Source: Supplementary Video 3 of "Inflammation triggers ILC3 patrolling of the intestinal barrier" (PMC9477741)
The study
The authors use intravital two-photon imaging of the opened terminal ileum in anaesthetised reporter mice to follow ILC3s in living tissue, and test which signals influence their behaviour.

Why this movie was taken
It is the steady-state (untreated) recording in Ncr1-GFP Il22-TdT mice. Green (GFP) reports Ncr1 (NKp46), carried by group 1 ILCs and NKp46+ ILC3s; red (TdTomato) reports Il22 expression. Cells with both are taken as Il22-expressing NKp46+ ILC3s. Blue is Hoechst (nuclei), injected before imaging. The large panel shows villi; the two right-hand panels are enlargements numbered 1 and 2. By the caption, square 1 is a GFP+ TdT+ ILC3 and square 2 a GFP- TdT+ cell. The whitish spots are not explained. Frames are 2D projections of z-stacks, typically 40-60 µm thick, 7 µm steps, one stack per 60 s. Scale bar 50 µm; a clock is printed (units not stated). The file opens with a title card.

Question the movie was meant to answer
How do Il22-expressing NKp46+ ILC3s in the villi behave over time at steady state, compared with Il22-expressing cells lacking Ncr1-GFP?

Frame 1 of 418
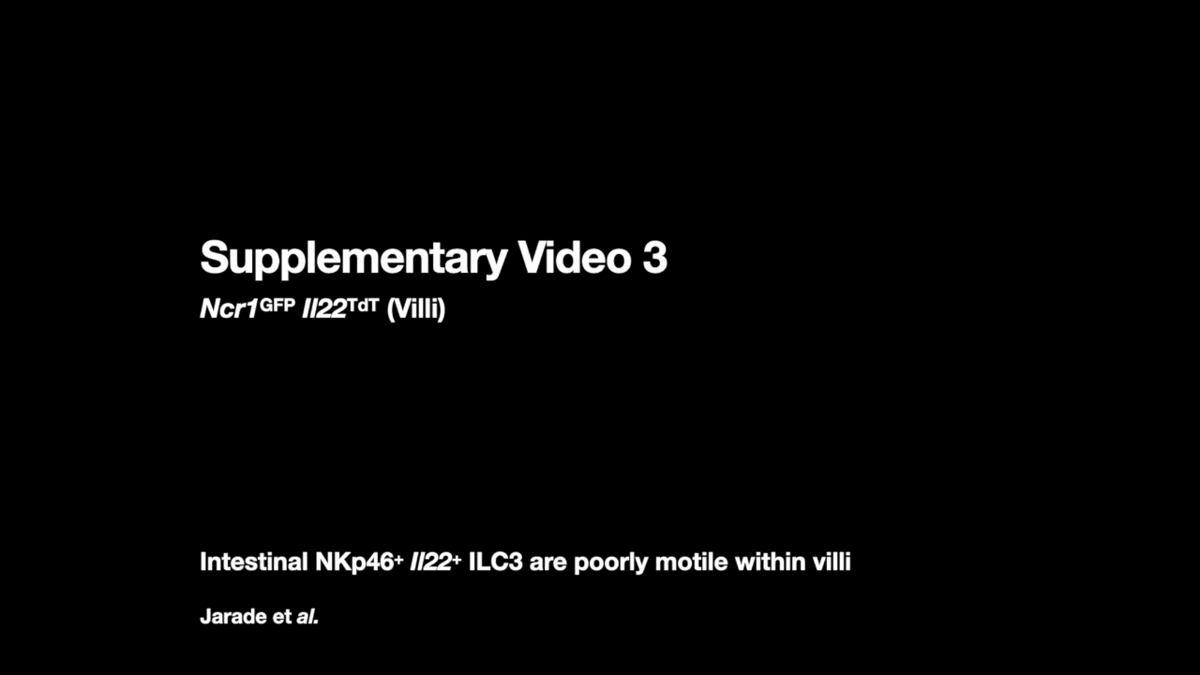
The system is the lamina propria of ileal villi, where ILC3s sit beneath a single-layered epithelium, among capillaries, a lacteal, stromal cells and phagocytes. From other work, myeloid cells that sense microbes release IL-23 and IL-1β, which drive ILC3s to make IL-22. Epithelial cells carry the IL-22 receptor and answer through STAT3 with antimicrobial proteins, mucus-related changes and repair. ILC3s are largely tissue-resident, so how far each one travels probably determines whether it serves a local patch of epithelium or patrols more widely.

Two reporters sort the cells. Ncr1-GFP marks NKp46+ ILC3s but also group 1 ILCs, so GFP alone does not identify an ILC3; Il22-TdTomato alongside it does. Cells with TdTomato alone could be NKp46-negative ILC3s or IL-22-producing T cells, which often crawl actively in other tissues. Comparing the two asks whether residence is a feature of the NKp46+ ILC3 or of any Il22-expressing cell in this niche, without added stimulation.

No tissue is visible yet: this frame is a title card. It states that NKp46+ Il22+ ILC3s are poorly motile within villi, which is the authors' conclusion and still has to be tested against the cells themselves.

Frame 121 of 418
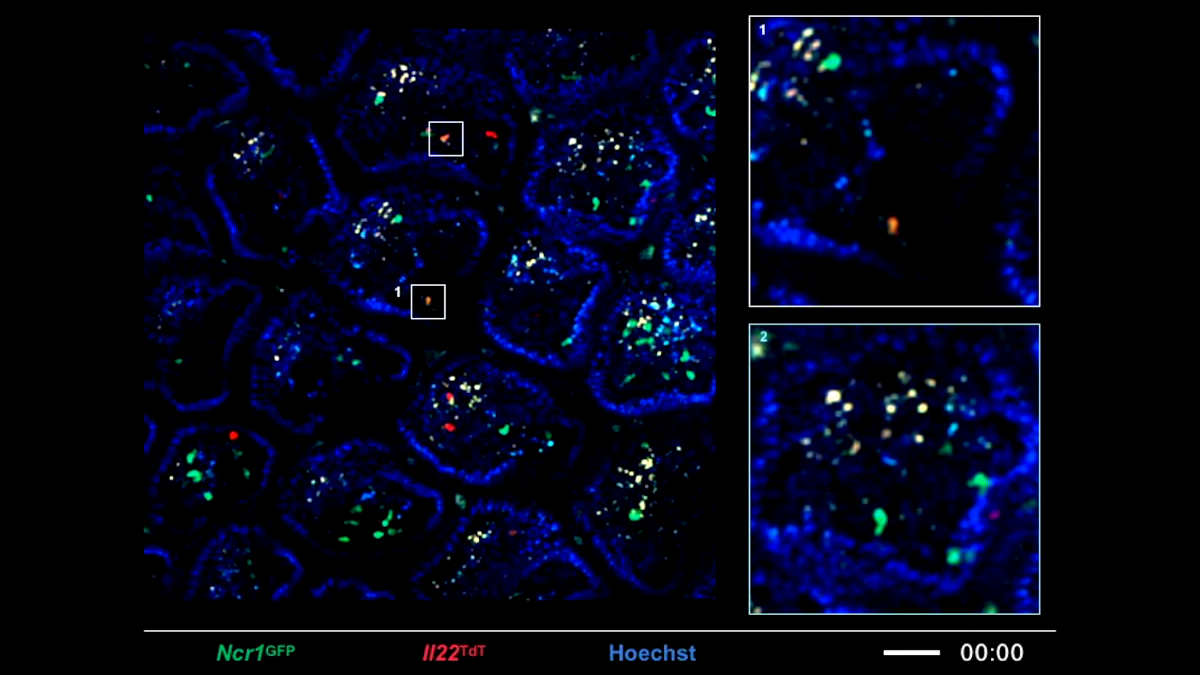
Most villus ILCs are not visibly reporting Il22 at rest. The clock reads 00:00, so this first tissue image gives a census, not behaviour. Hoechst outlines each villus by its single row of epithelial nuclei. Ncr1-GFP cells lie inside, several per villus and unevenly shared, whereas Il22-TdTomato cells are few. Many GFP-only cells could be group 1 ILCs, or NKp46+ ILC3s whose Il22 is off or below detection; from other work, NKp46+ ILC3s seem to make IL-22 mainly when myeloid cells release IL-23 in response to pathogens (PMC6713999).

The cell in square 1 carries both reporters, fitting an Il22-expressing NKp46+ ILC3. It is small and compact, beside a stretch where the epithelial row fades from the imaged slab. A second boxed cell, in the uppermost central villus, also carries GFP with its TdTomato, so it may be another. Its unboxed neighbour and several cells elsewhere show TdTomato alone, so Il22 expression is not confined to Ncr1+ cells; these may be NKp46-negative ILC3s or T cells. Enlargement 2 shows only a faint TdTomato signal near the epithelium.

The whitish clusters in villus cores are possibly autofluorescent phagocytes, so they should not be counted as double-positive ILC3s.

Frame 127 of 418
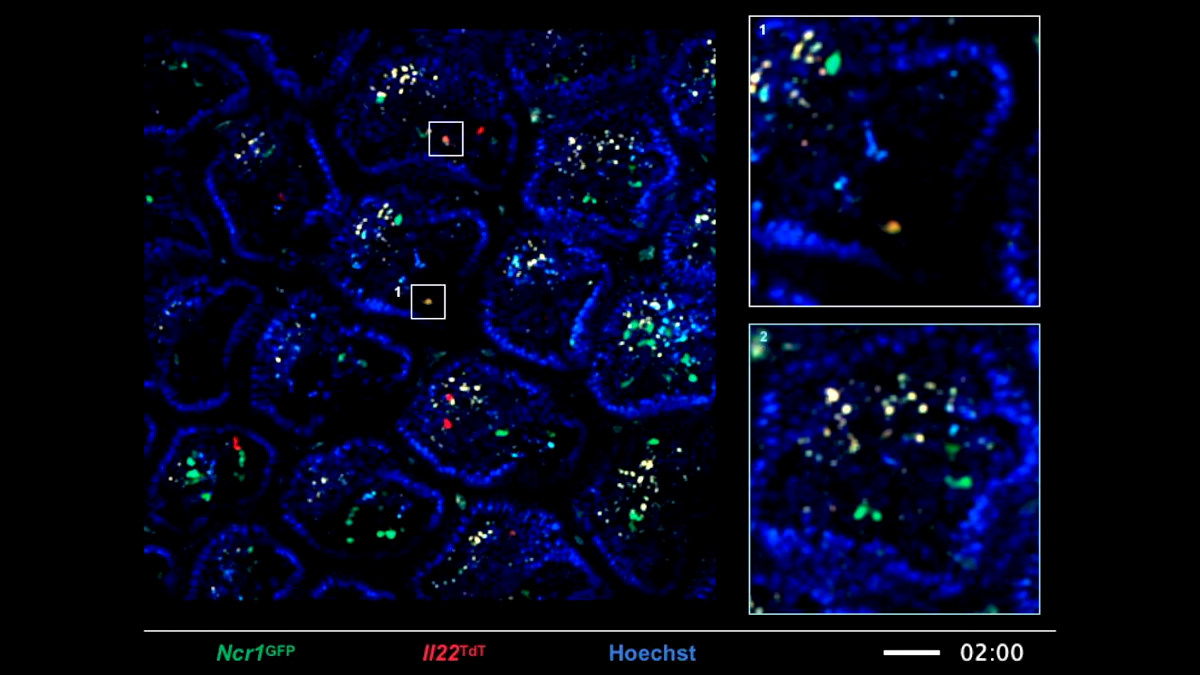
The Il22-expressing cells already differ in how they use the lamina propria, though two minutes (reading the clock as minutes and seconds, one stack per minute) is too short to classify them. The double-positive ILC3 in square 1 stays beside the same stretch of epithelium and only remodels its outline, from elongated to rounded to flattened, which suggests cortical activity without translocation. Its shift toward GFP is too fast for reporter turnover, so it probably reflects coarse depth sampling.

By contrast, a TdTomato-only cell in the uppermost central villus advances about 10 µm in two steps while the epithelial nuclei hold still, so it is crawling. Another, in the lower-left villus, stretches inward from a rounded shape. Two in a central villus barely move, so lacking Ncr1-GFP does not guarantee motility.

Some GFP-only cells in enlargement 2 also change shape and shift several micrometres. These could be group 1 ILCs, so they do not show how NKp46+ ILC3s behave.

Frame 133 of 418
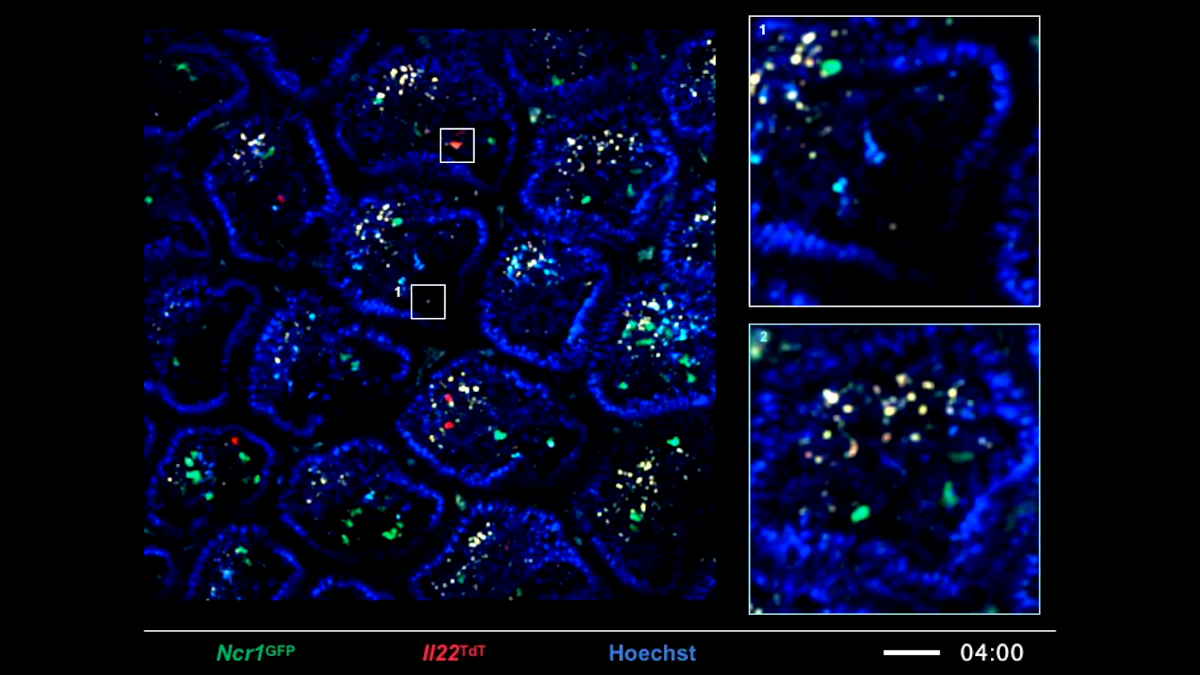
A second Il22-expressing cell that carries both signals now begins to crawl. The boxed cell in the uppermost central villus, which had held within about 2 µm, covers roughly 10 µm through the lamina propria in two minutes while the epithelium stays in register. It lengthens between steps, as an amoeboid leukocyte does by pushing its front ahead of its nucleus. Its GFP makes an NKp46+ ILC3 likely, although overlap with a GFP-only cell in depth is not excluded; if it is one, poor motility is not universal. The TdTomato-only neighbour that crawled first has faded to a faint streak near it.

Not every Il22-expressing cell travels. The central-villus pair stays put, and the lower-left TdTomato-only cell rounds up again, so its earlier stretch was not the start of migration.

The double-positive ILC3 in square 1 holds its place at three minutes, then nearly vanishes within one step, too fast for loss of its reporters. It probably left the sampled depth, so sideways stillness cannot exclude movement in z.

Enlargement 2 shows a neighbouring villus with no boxed cell yet; GFP-only cells there keep reshaping, with little net travel.

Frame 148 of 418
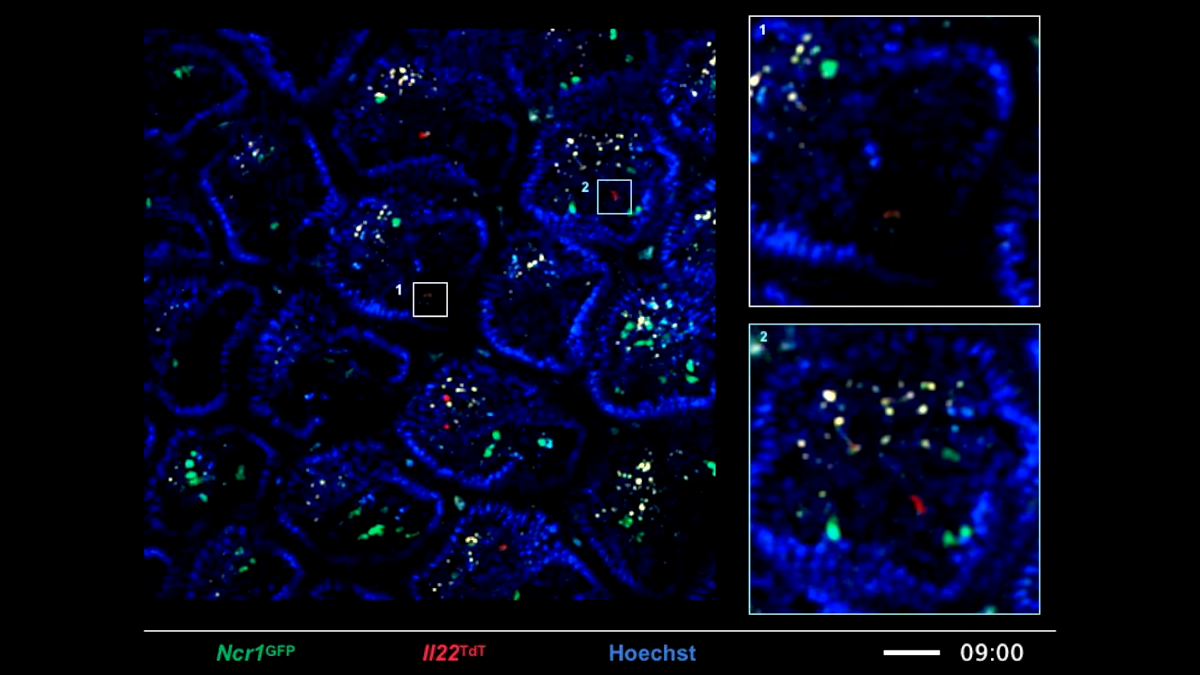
The double-positive ILC3 in square 1 keeps its post. It reappears at 05:00 beside the same epithelium and stays there to 09:00, changing outline and brightness. Its earlier disappearance was therefore a brief excursion in depth or a sampling gap, not departure.

A TdTomato-only cell enters enlargement 2, faint at 07:00, round and bright at 08:00, then elongated. Neighbouring landmarks hold steady as it appears, and new TdTomato would take far longer to mature, so it probably crawled in from another depth. Nearby GFP-only cells creep roughly 15 µm toward the villus margin, more net travel than I saw before.

The boxed double-signal cell in the uppermost central villus slows to about 3 µm per minute, still moving another 12 µm by 08:00, then is lost at 09:00. The cell visible there is probably its TdTomato-only neighbour, since both were present at 08:00. If the boxed cell is an NKp46+ ILC3, its roughly 23 µm of net travel in eight minutes contrasts with the cell in square 1 and argues against uniform immobility.

Whitish spots dim in several villus cores at 09:00, suggesting a depth shift, so losses then are not proof of migration.

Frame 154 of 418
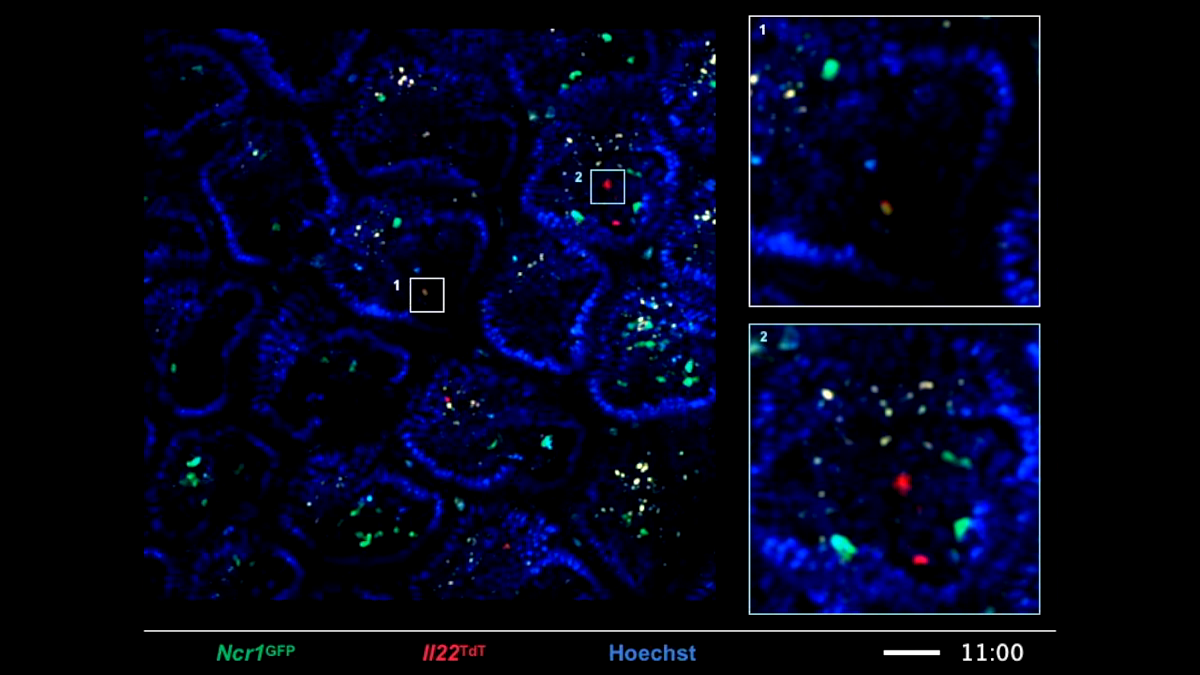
The two Il22-expressing cells in the numbered squares now use the villus differently. The TdTomato-only cell in square 2 crawls from near the epithelium toward the core, covering about 6 µm in each of two one-minute steps while the epithelial nuclei hold still. It swings its long axis, then gathers into a lobed, rounded body, the extend-and-retract cycle of amoeboid migration. Either a T cell or an NKp46-negative ILC3 could do this. The double-positive ILC3 pivots and shifts only about 4 µm, and its GFP component returns, supporting depth sampling rather than reporter loss.

A second TdTomato cell appears near the villus margin at 11:00, too abruptly for new expression. Whitish spots dim and TdTomato cells fade in other villi, including the more marginal of the central-villus pair, so a depth shift could have revealed it. Nearby GFP-only cells also stretch, one moving roughly 9 µm.

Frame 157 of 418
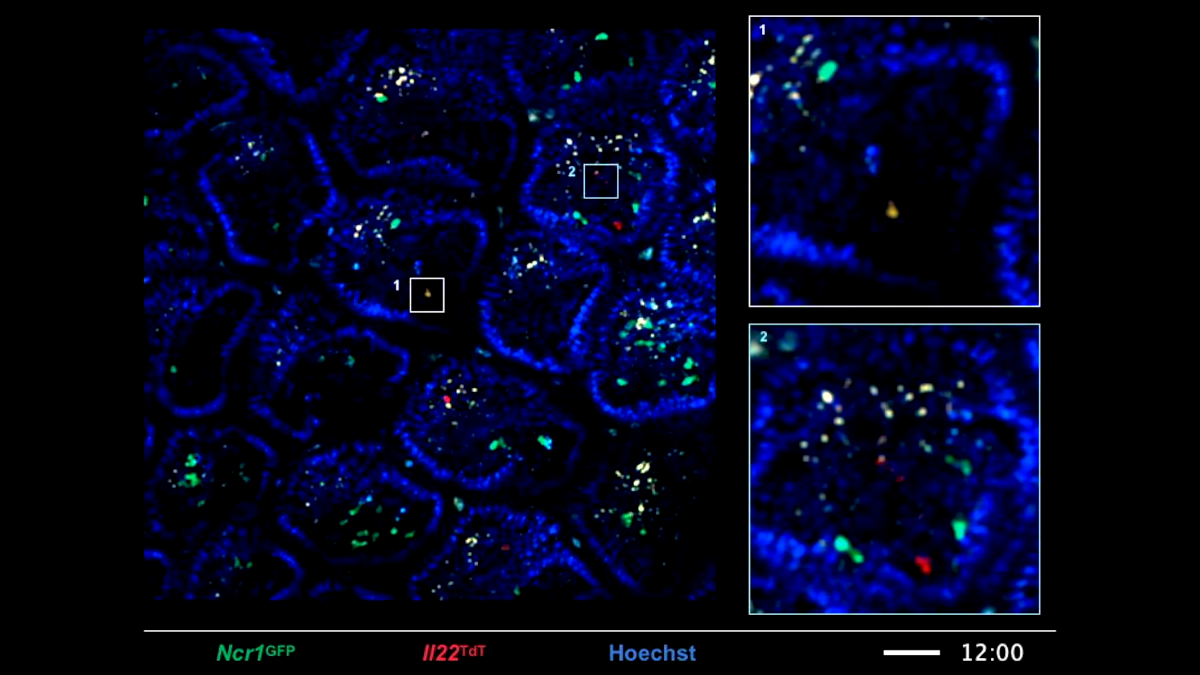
The TdTomato-only cell in square 2 is probably still advancing toward the villus core, but most of it is no longer sampled. Its compact body at 11:00 is replaced at 12:00 by two faint specks, one near its old position and one about 13 µm farther along its earlier path. They could be the rear and front of a stretched cell threading between stromal elements, or unrelated fragments. Loss of reporter or death is unlikely in one minute. Whitish spots brighten in several villi at the same step, so a depth shift may explain part of the fading.

The double-positive ILC3 moves only about 3 µm, and its two signals now overlap evenly, again consistent with a resident cell adjusting its shape. The second TdTomato cell near the villus margin lengthens with little displacement. A nearby GFP-only cell becomes two-lobed while keeping its position, so reshaping is common among these lymphocytes and does not by itself mean migration.

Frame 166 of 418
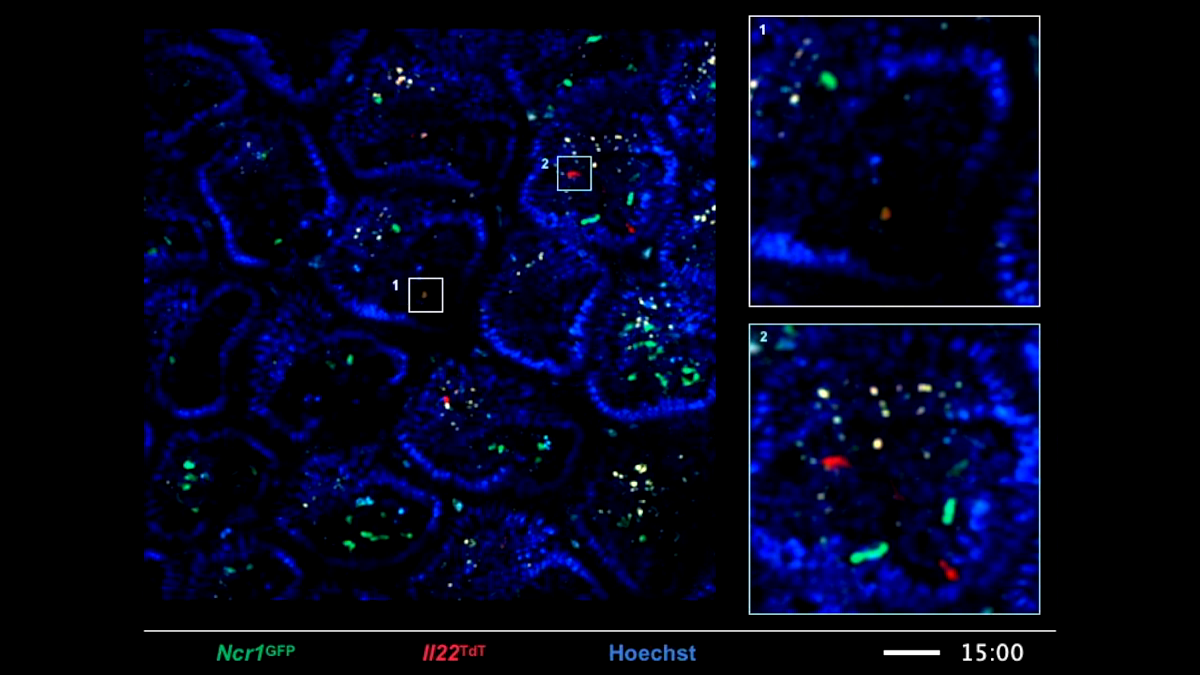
The TdTomato-only cell in square 2 is migrating through the lamina propria, and it now speeds up. Its body returns at 13:00 at the site of one of the two earlier specks, which supports a brief loss from the sampled depth. It then stretches along its path and covers roughly 6 µm by 14:00 and 12 µm by 15:00, crossing the core toward one flank while the epithelial nuclei hold still. The other speck leaves something faint behind, so it may never have belonged to this cell.

The TdTomato cell near the margin also crawls, about 12 µm in three minutes, so my earlier impression of little displacement held only briefly. Nearby GFP-only cells elongate and drift up to about 9 µm.

The double-positive ILC3 almost vanishes at 13:00 and 14:00, then returns within 4 µm of its post at 15:00. It is probably resident, moving in and out of depth, though a shift in the imaged plane is possible, since whitish spots dim elsewhere at 15:00.

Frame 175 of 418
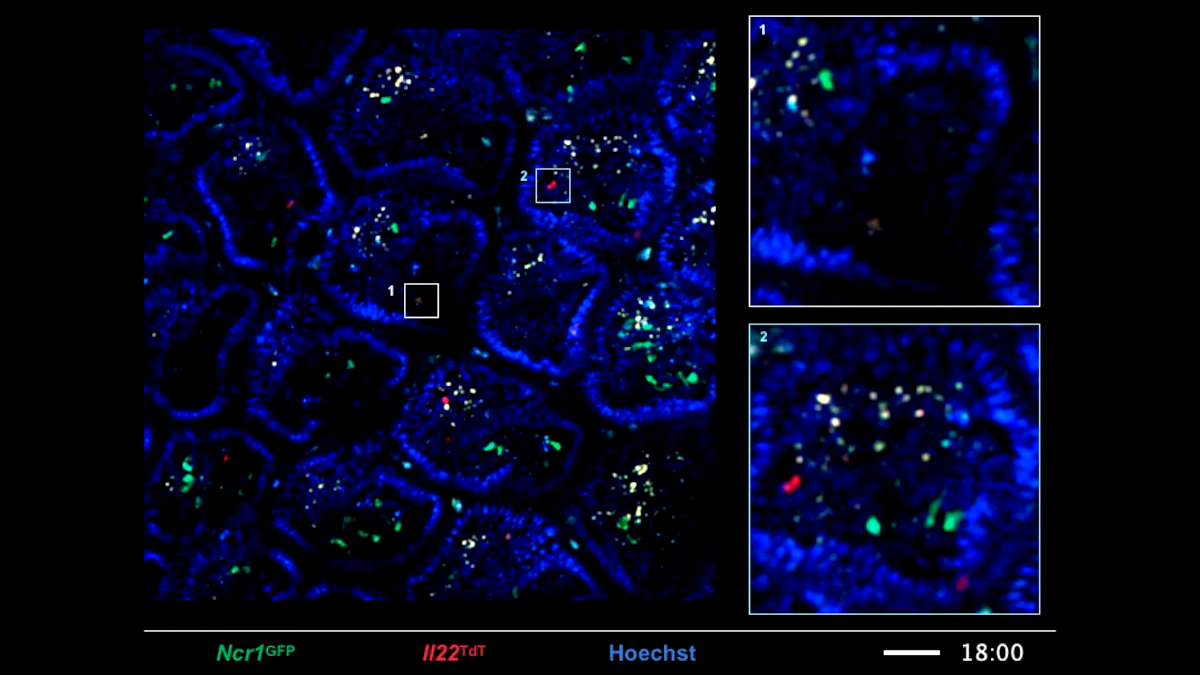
The TdTomato-only cell in square 2 keeps migrating along a fairly steady path, ending about 20 µm farther on, near the epithelium of the opposite flank. Its pace is uneven: about 12 µm by 16:00, roughly 4 µm while it stretches by 17:00, then 8 µm as it gathers into a bright, lobed body. This rhythm fits amoeboid crawling that pauses where stroma constrains the cell. A stationary TdTomato-only cell in a central villus again shows that lacking Ncr1-GFP does not dictate migration.

The double-positive ILC3 shifts about 6–7 µm, mostly by 17:00, then holds. That is roughly one cell width, so it is repositioning locally rather than fixed. Its dimming at 16:00 and 18:00 is probably depth sampling.

GFP-only cells also move; one rounds up and travels about 13 µm from the margin toward the core. Two others come to lie side by side, probably neighbours rather than a division, since two bodies were already present at 15:00. TdTomato cells newly visible in other villi may reflect a depth shift, because whitish spots brighten there too.

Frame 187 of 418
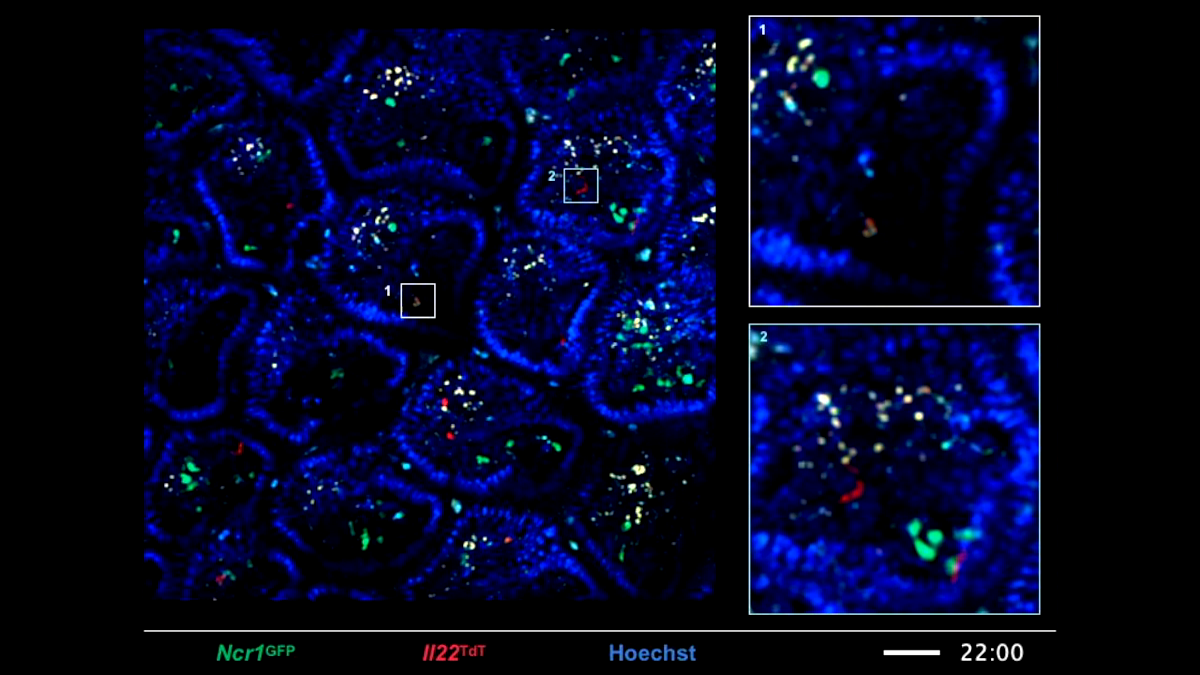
The TdTomato-only cell in square 2 does not stay at the flank it reached; it turns and crawls back toward the villus core. It dims and shifts only about 5 µm by 19:00, then bends into an elongated body and advances in uneven steps of roughly 6–10 µm per minute, ending about 26 µm from its 18:00 position while the epithelial nuclei hold still. A pause followed by reorientation fits local searching within one villus better than directed travel, though the guiding cue is unknown.

The double-positive ILC3 stays within about 3 µm of its post, and both signals recover as it becomes two-lobed, strengthening the contrast with square 2.

GFP-only cells near the margin gather into a loose cluster, one probably travelling 20 µm or more. By 22:00 another overlaps the second TdTomato cell, which moved inward about 7 µm. This could be contact or stacking in depth, and does not establish a double-positive cell. TdTomato cells brighten in several other villi, so some may have entered the sampled depth.

